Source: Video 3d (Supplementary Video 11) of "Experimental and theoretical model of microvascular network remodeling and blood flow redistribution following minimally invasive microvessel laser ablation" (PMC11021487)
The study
The authors use a multiphoton laser to interrupt selected arteries and veins in the skin of living mice fitted with a dorsal skinfold window chamber, then image the network for up to 30 days to study blood flow and vessel diameters.

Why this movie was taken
It is the day 30 view in a series following Region 3, where an artery/vein pair was ablated on day 0. The mouse is an αSMA-DsRed/Tie2-GFP double transgenic (FVB). Most of the movie is intravital bright-field imaging, with blood appearing red; brown material marks ablation scar. Toward the end the microscope is switched to the DsRed channel (smooth muscle cells) and then, per the legend, to GFP (Tie2-positive endothelial cells). Printed labels A and V presumably mean artery and vein. One circular field of view; no clock or scale bar is seen in the supplied frames, and frame interval is not stated. The match to Video 3d rests mainly on file order.

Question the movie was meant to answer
On day 30, what do the vessels around the ablation site look like, and where and in which direction does blood flow?

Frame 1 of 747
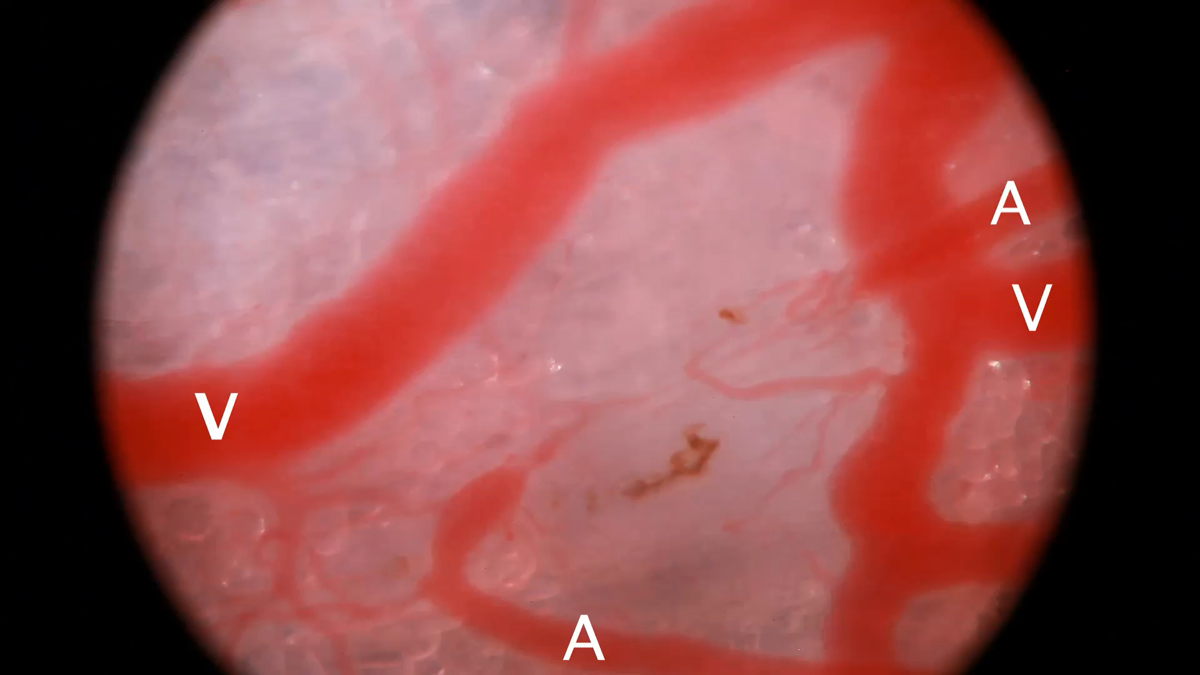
This is the skin microcirculation of a living mouse thirty days after an artery and vein pair was cut by laser, and hemoglobin in the red cells provides the contrast. Normally arteries, ringed by contractile smooth muscle, feed arterioles and capillaries, and thinner-walled, wider veins drain them. When a trunk is cut, pressure differences push blood through whatever connections remain. In other tissues, sustained changes in shear stress make endothelium and smooth muscle widen the used paths and let the unused ones regress. The experiment asks which routes carry blood here, and which way.

The network now looks remodelled but not restored along the original line. Brown scar lies in pale, sparsely vascularised tissue, and no large vessel crosses it. The labelled artery segments face each other across this gap: one breaks up near the vein into a tuft of fine, winding vessels, the other bends and tapers into thin branches, which are probably collaterals or sprouts. The veins, by contrast, form a broad, continuous arch around the gap, a plausible drainage detour, though its earlier width is not shown here. Small vessels weave among rounded cells, probably adipocytes, beside the intact trunks. A single frame cannot show flow direction.

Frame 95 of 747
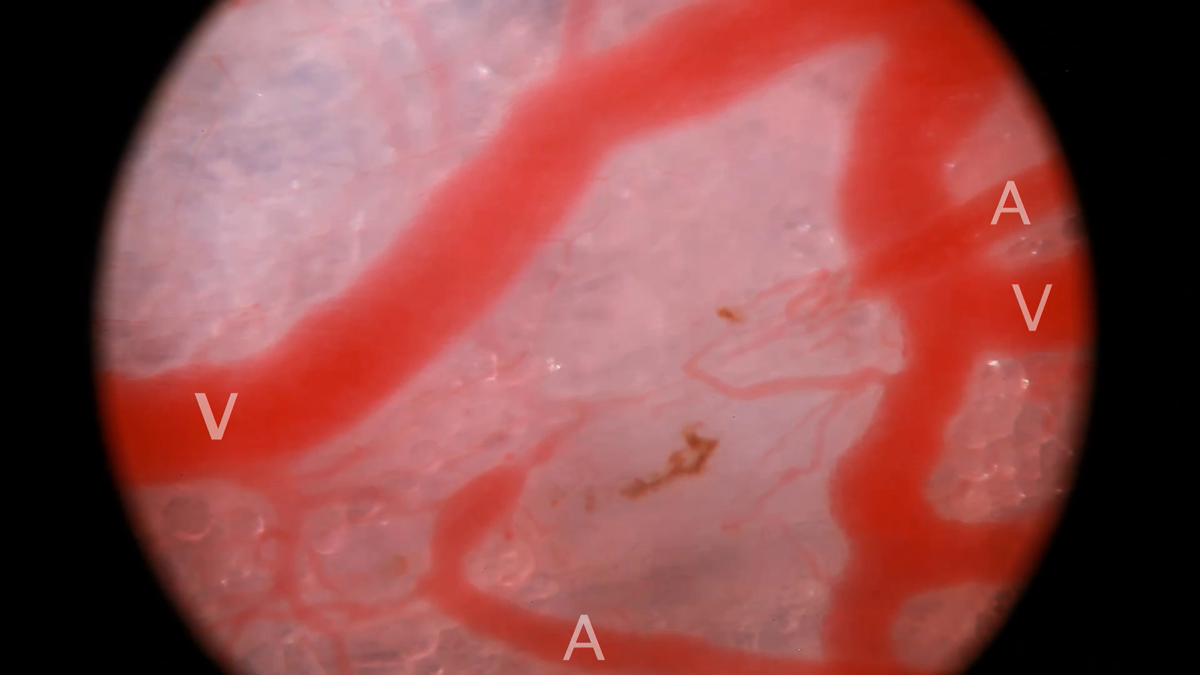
The network is stable in form but blood moves through it, and part of its direction can be read. In the lower artery, faint streaks of uneven red-cell density travel from the intact trunk, round the bend and toward the severed end, so this segment is fed from its far side and delivers blood to the edge of the scar. Beside the scar, red-cell trains and paler gaps, probably plasma with few cells, pass along a thin winding vessel toward the vein, while a finer strand next to it fills and then fades. Both therefore drain the scar edge.

Inside the vein, the density pattern moves both ways from the point where the hairpin opens: along the scar-side wall toward the artery crossing, and in the opposite direction below it. Small-vessel drainage thus appears to feed a slow stretch of vein between two exits. The artery, arch and hairpin hold their calibre to within a few percent, so no vasomotion shows. Direction in the venous arch and the upper artery stays unresolved.

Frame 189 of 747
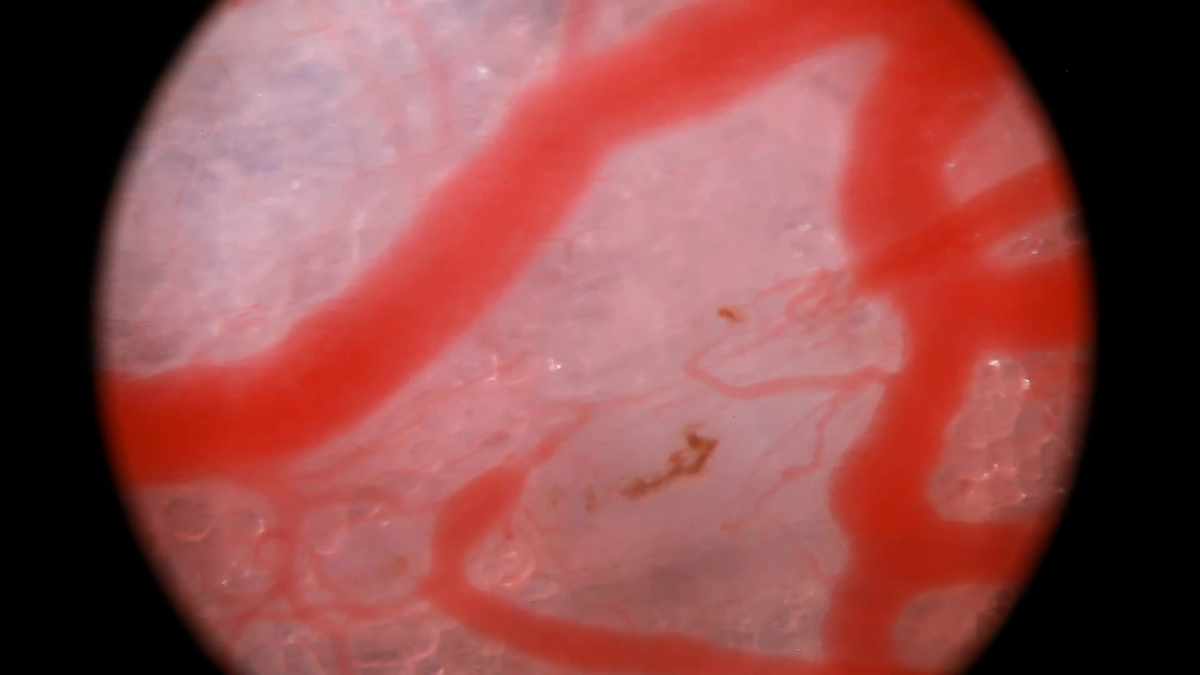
Blood keeps the same routes: the lower artery still carries red cells toward its severed end, and pale gaps still move up the winding vessel into the vein. The arteries, venous arch and hairpin keep their calibre, so nothing suggests vasomotion or a vessel opening or closing.

Where the upper artery meets the vein, the artery keeps its own straight borders as a darker band across it, as expected if light passes through two overlapping columns of blood. This favours a crossing over an arteriovenous shunt, though a small connection could be hidden there. Beyond the vein, the artery gives way to the winding tuft, and a hairpin-shaped vessel near the scar runs back to the vein wall. In a thin strand on the inner side of the hairpin, the red-cell pattern steps steadily away from the tuft toward the hairpin's bend. Some blood leaving the upper artery therefore probably returns locally, through the tuft and hairpin, to the vein. Movement inside the hairpin's own broad limb is too uniform to read, so that last step is inferred.

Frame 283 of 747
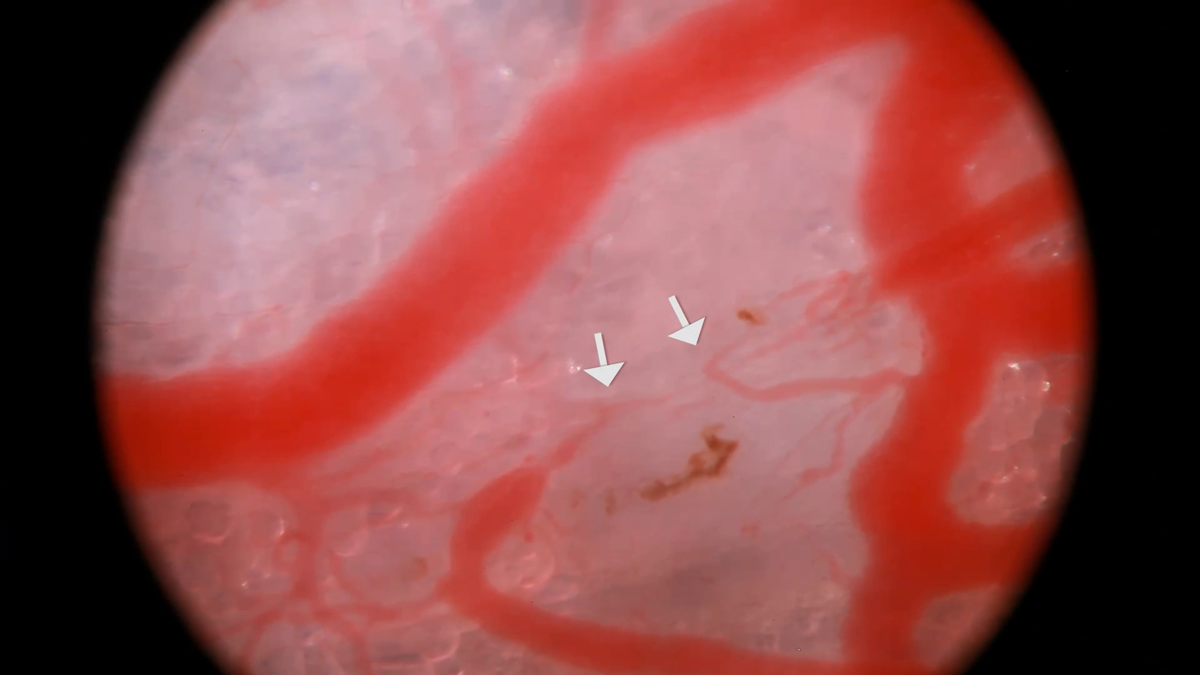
Blood still runs through the lower artery toward its severed end, and the slight softening and return of the thinnest vessels follows focus, so they did not empty and refill. The authors' arrows now point to the lower artery's thin extension and the hairpin's bend; their legend says these mark blood passing from the ends of the cut artery into the capillary bed.

The lower artery narrows sharply at a neck beyond its wide segment, then continues as a slender vessel with a faint branch reaching toward the hairpin. In that faint branch the red-cell pattern moves away from the hairpin's bend, toward the lower artery's extension, while the strand inside the hairpin still carries cells from the tuft to the bend. Blood from the upper artery's side may therefore reach the lower artery's capillary bed, and the two arterial ends would then feed the same bed from opposite sides. I cannot trace an unbroken lumen at the bend, so continuity is a guess. Such a narrow path would probably carry little flow, because resistance rises steeply as radius falls.

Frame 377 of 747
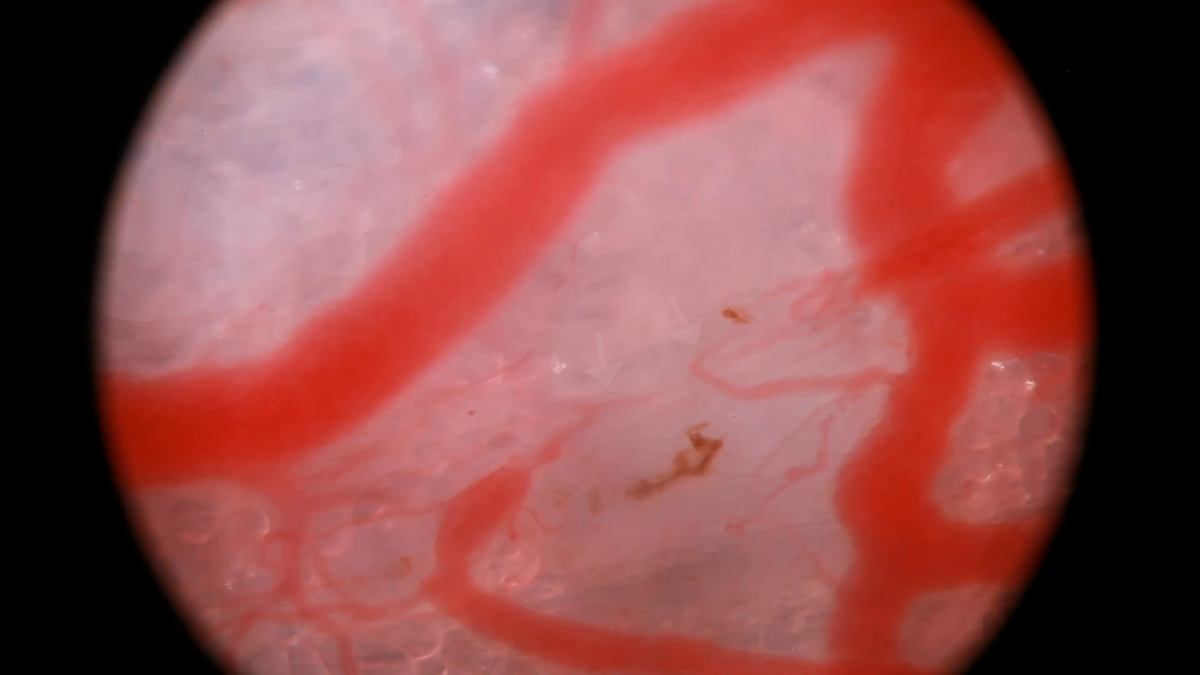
A pale gap now sweeps the length of the winding vessel beside the scar. It enters at the far end in the pale tissue, leaves the vessel visibly interrupted partway along, and nears the vein by the end of the interval, about 110 frames after it set out. This is most simply a plug of plasma carrying few red cells, and its travel shows directly that the vessel drains into the vein and receives blood from beyond its faded end. The hairpin beside it stays filled, so the gap belongs to this vessel and not to a change of focus.

The arteries and venous arch keep their calibre, and the lower artery still sends blood toward the scar. It has other outlets too: fine branches leave its bend and run among the probable adipocytes toward a small vessel that appears to join the venous arch. Blood could pass from artery to vein through this bed without crossing the gap, which may help explain why the severed segment stays open at day 30. In developing retina and zebrafish, segments with little flow tend to regress [PMC4401640].

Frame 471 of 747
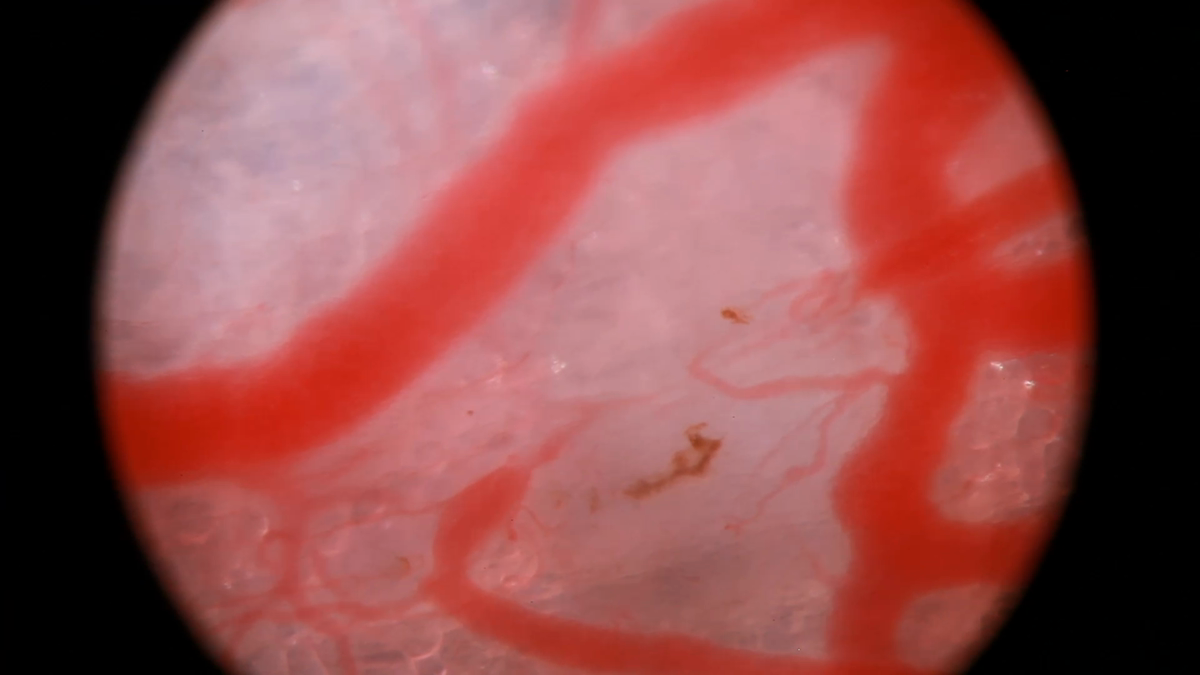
The pale gap leaves the winding vessel and enters the vein, where paler streaks then drift along the scar-side wall away from the artery crossing. Just above the shared outlet, the pattern moves the other way, toward the crossing, and repeats about every 12 frames. The venous stream thus divides where the hairpin and its tributary open. The rhythm may come from heartbeat or breathing, but without a time scale I cannot tell. Behind the gap, the winding vessel refills with red cells and stays evenly filled.

The winding vessel's role is now clear: it is a venular tributary that converges with the hairpin close to the vein wall. Its uneven, kinked course would suit a small vessel reshaped during repair, but kinks alone cannot distinguish new growth from a distorted survivor. Both artery segments, the venous arch and the hairpin keep their calibre, and the lower artery still carries blood toward its severed end. No vessel opens, closes or visibly changes tone, which fits a remodelled bed holding its form.

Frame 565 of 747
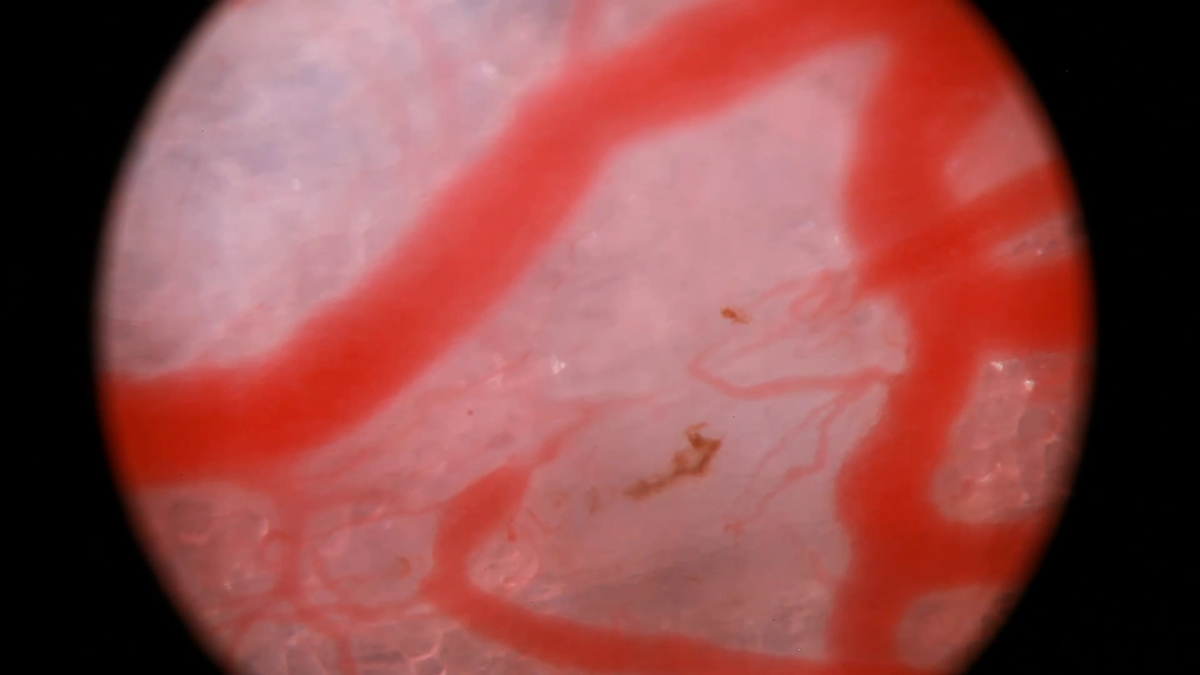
The finer strand on the scar side of the winding vessel fills with red cells. Its contrast rises by about half between roughly frames 480 and 510 and then stays high, while the winding vessel and the hairpin beside it do not change, so more red cells and not sharper focus explain it. The strand was already faintly present, so it has not just grown. Capillaries often fill intermittently because red cells divide unevenly at branch points, and that is probably what happens here.

The strand and the winding vessel converge on the outlet they share with the hairpin at the vein wall. The gap that passed earlier along the winding vessel showed drainage toward the vein, so the converging pattern is a small venular drainage tree for the scar edge. The main vessels hold steady: the arteries, venous arch and hairpin keep their calibre, blood in the lower artery still heads for the severed end, and the vein's stream still divides at the outlet.

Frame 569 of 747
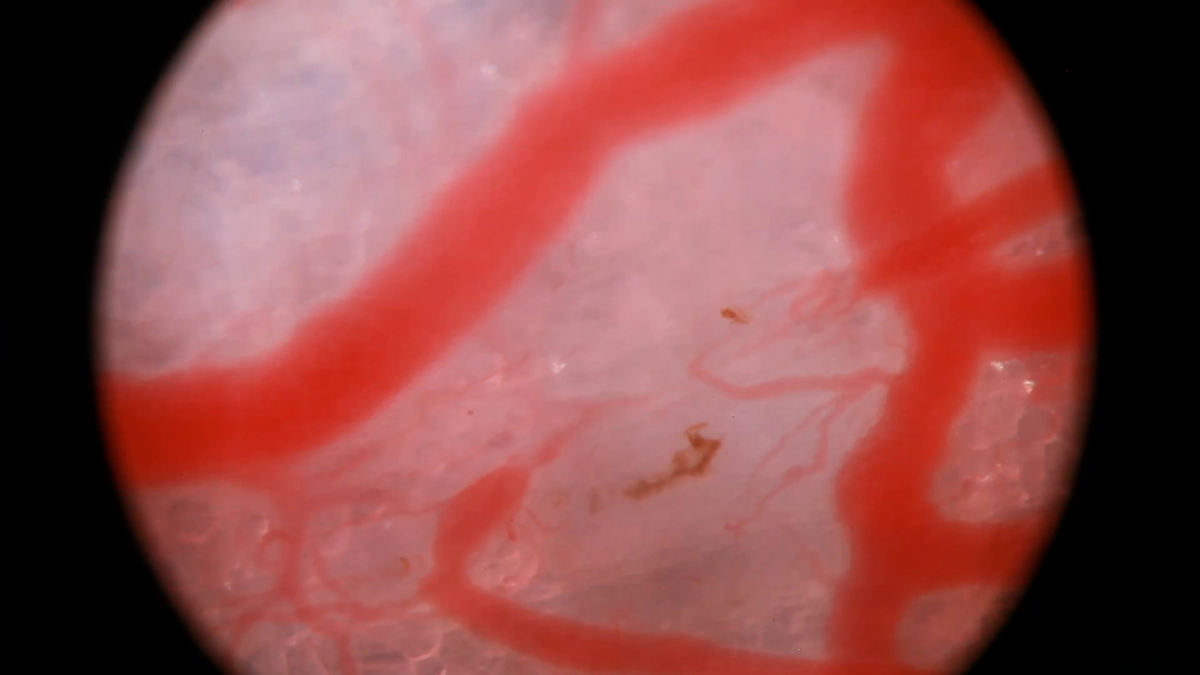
The network did not visibly change over these four frames: the artery segments, venous arch, hairpin and small tributaries keep the same calibre, course and red-cell filling. So brief an interval could easily miss slow vasomotion, so it only shows that nothing abrupt happened.

The finer strand beside the scar keeps the red cells it gained earlier. The winding strand next to it ends in a small forked, blood-coloured spot in the pale tissue. This is probably where the vessel branches or turns out of the focal plane. A blind sprout is unlikely, because gaps between red cells entered from this end earlier and travelled on to the vein, so blood must arrive from beyond it. These few frames are too short to add anything about flow direction.

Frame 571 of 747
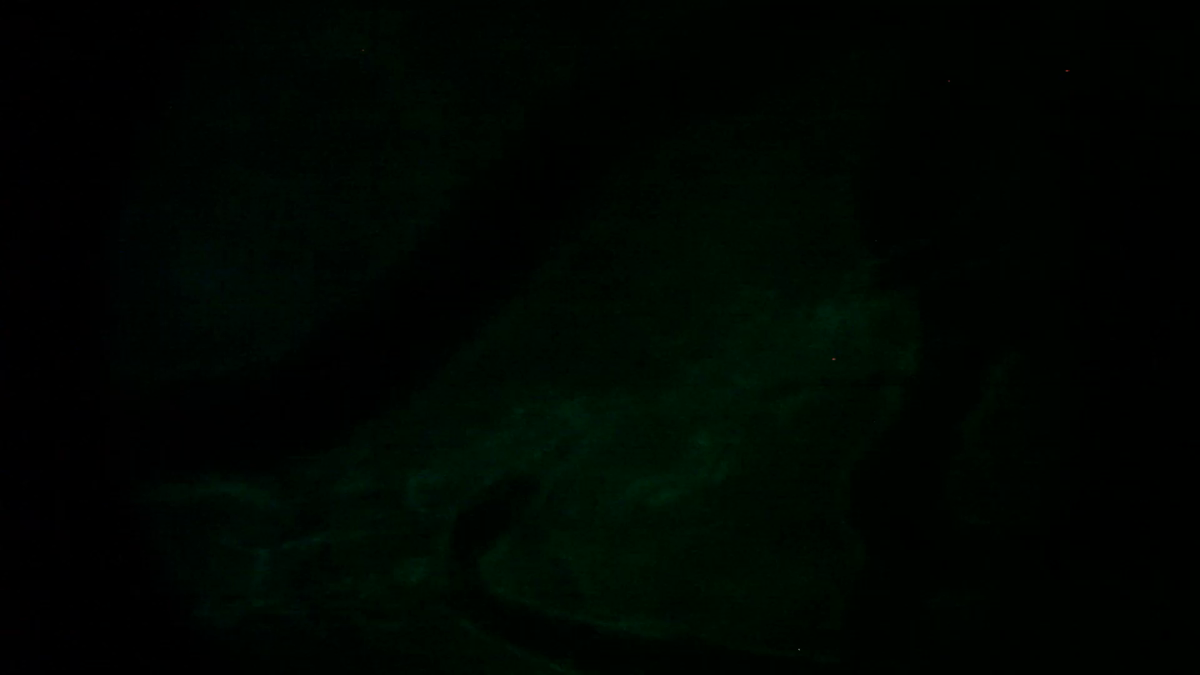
The tissue has not changed. The illumination has switched to fluorescence, so contrast now comes from emitted light. The display suggests the GFP channel, which would report Tie2-positive endothelium, although the legend lists DsRed first and this may be a transition frame.

The large blood-filled vessels, including the venous arch and lower artery, appear as dark silhouettes, probably because hemoglobin absorbs the light and their thin endothelial lining adds little. Signal instead follows parts of their borders, fine vessels among the probable adipocytes, and a hazy band from the lower artery's thin extension toward the tuft. If this is GFP, the band suggests more endothelium between the artery ends than red-cell filling revealed, which modestly supports a small-vessel bridge.

However, the brown scar itself also glows, so autofluorescence must contribute; collagen or Tie2-expressing macrophages could add more. The hairpin's draining limb is dark, consistent with a blood-filled lumen. Endothelial signal cannot show flow direction.

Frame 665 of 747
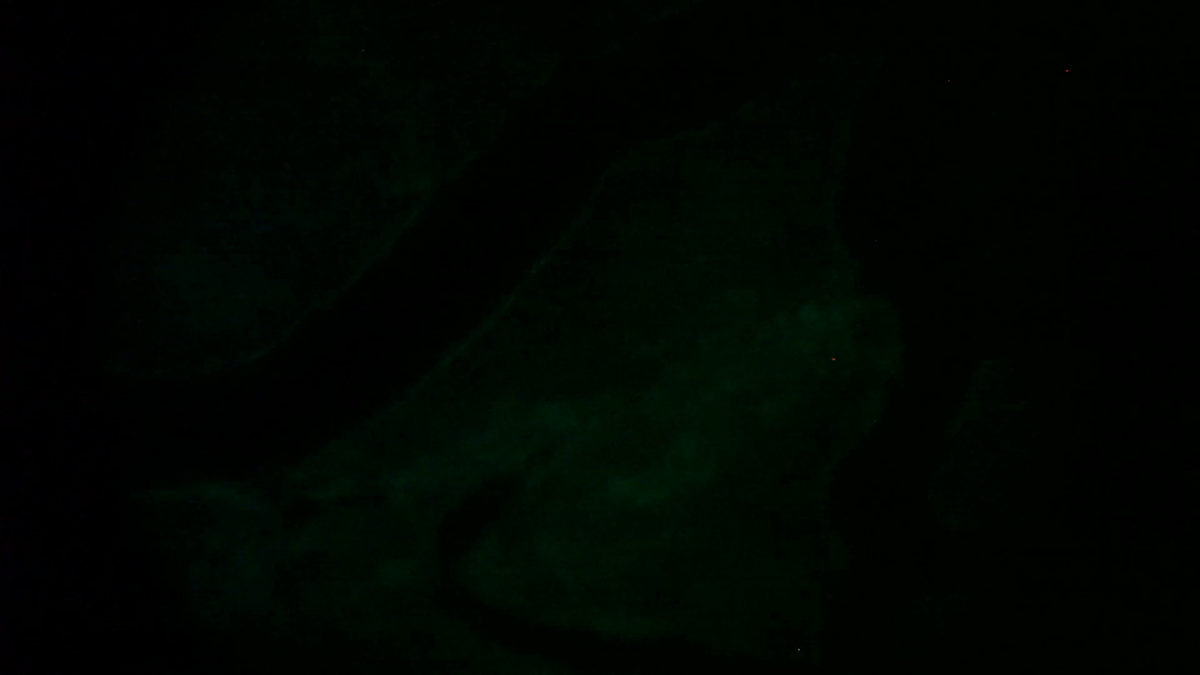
The Tie2-positive endothelium now shows most clearly along the venous arch: a thin, nearly continuous bright line follows both walls of its diagonal limb, with a fainter one on parts of the limb facing the scar. These lines sharpen late in the interval while the fine vessels among the probable adipocytes blur, so the focal plane has moved and GFP expression has not risen. A lining seen edge-on puts more endothelium in the light path, which explains a bright rim around a lumen darkened by hemoglobin. The unbroken rim fits a mature, intact lining, and I see no sprouts leaving it.

The sustained signal makes GFP more likely than the brief transition I considered earlier. The band between the artery ends also persists through the focus change, but it stays hazy and resolves no continuous tube, so the bridge remains unproven. The hairpin's dark limb fades with focus, which does not show that it emptied.

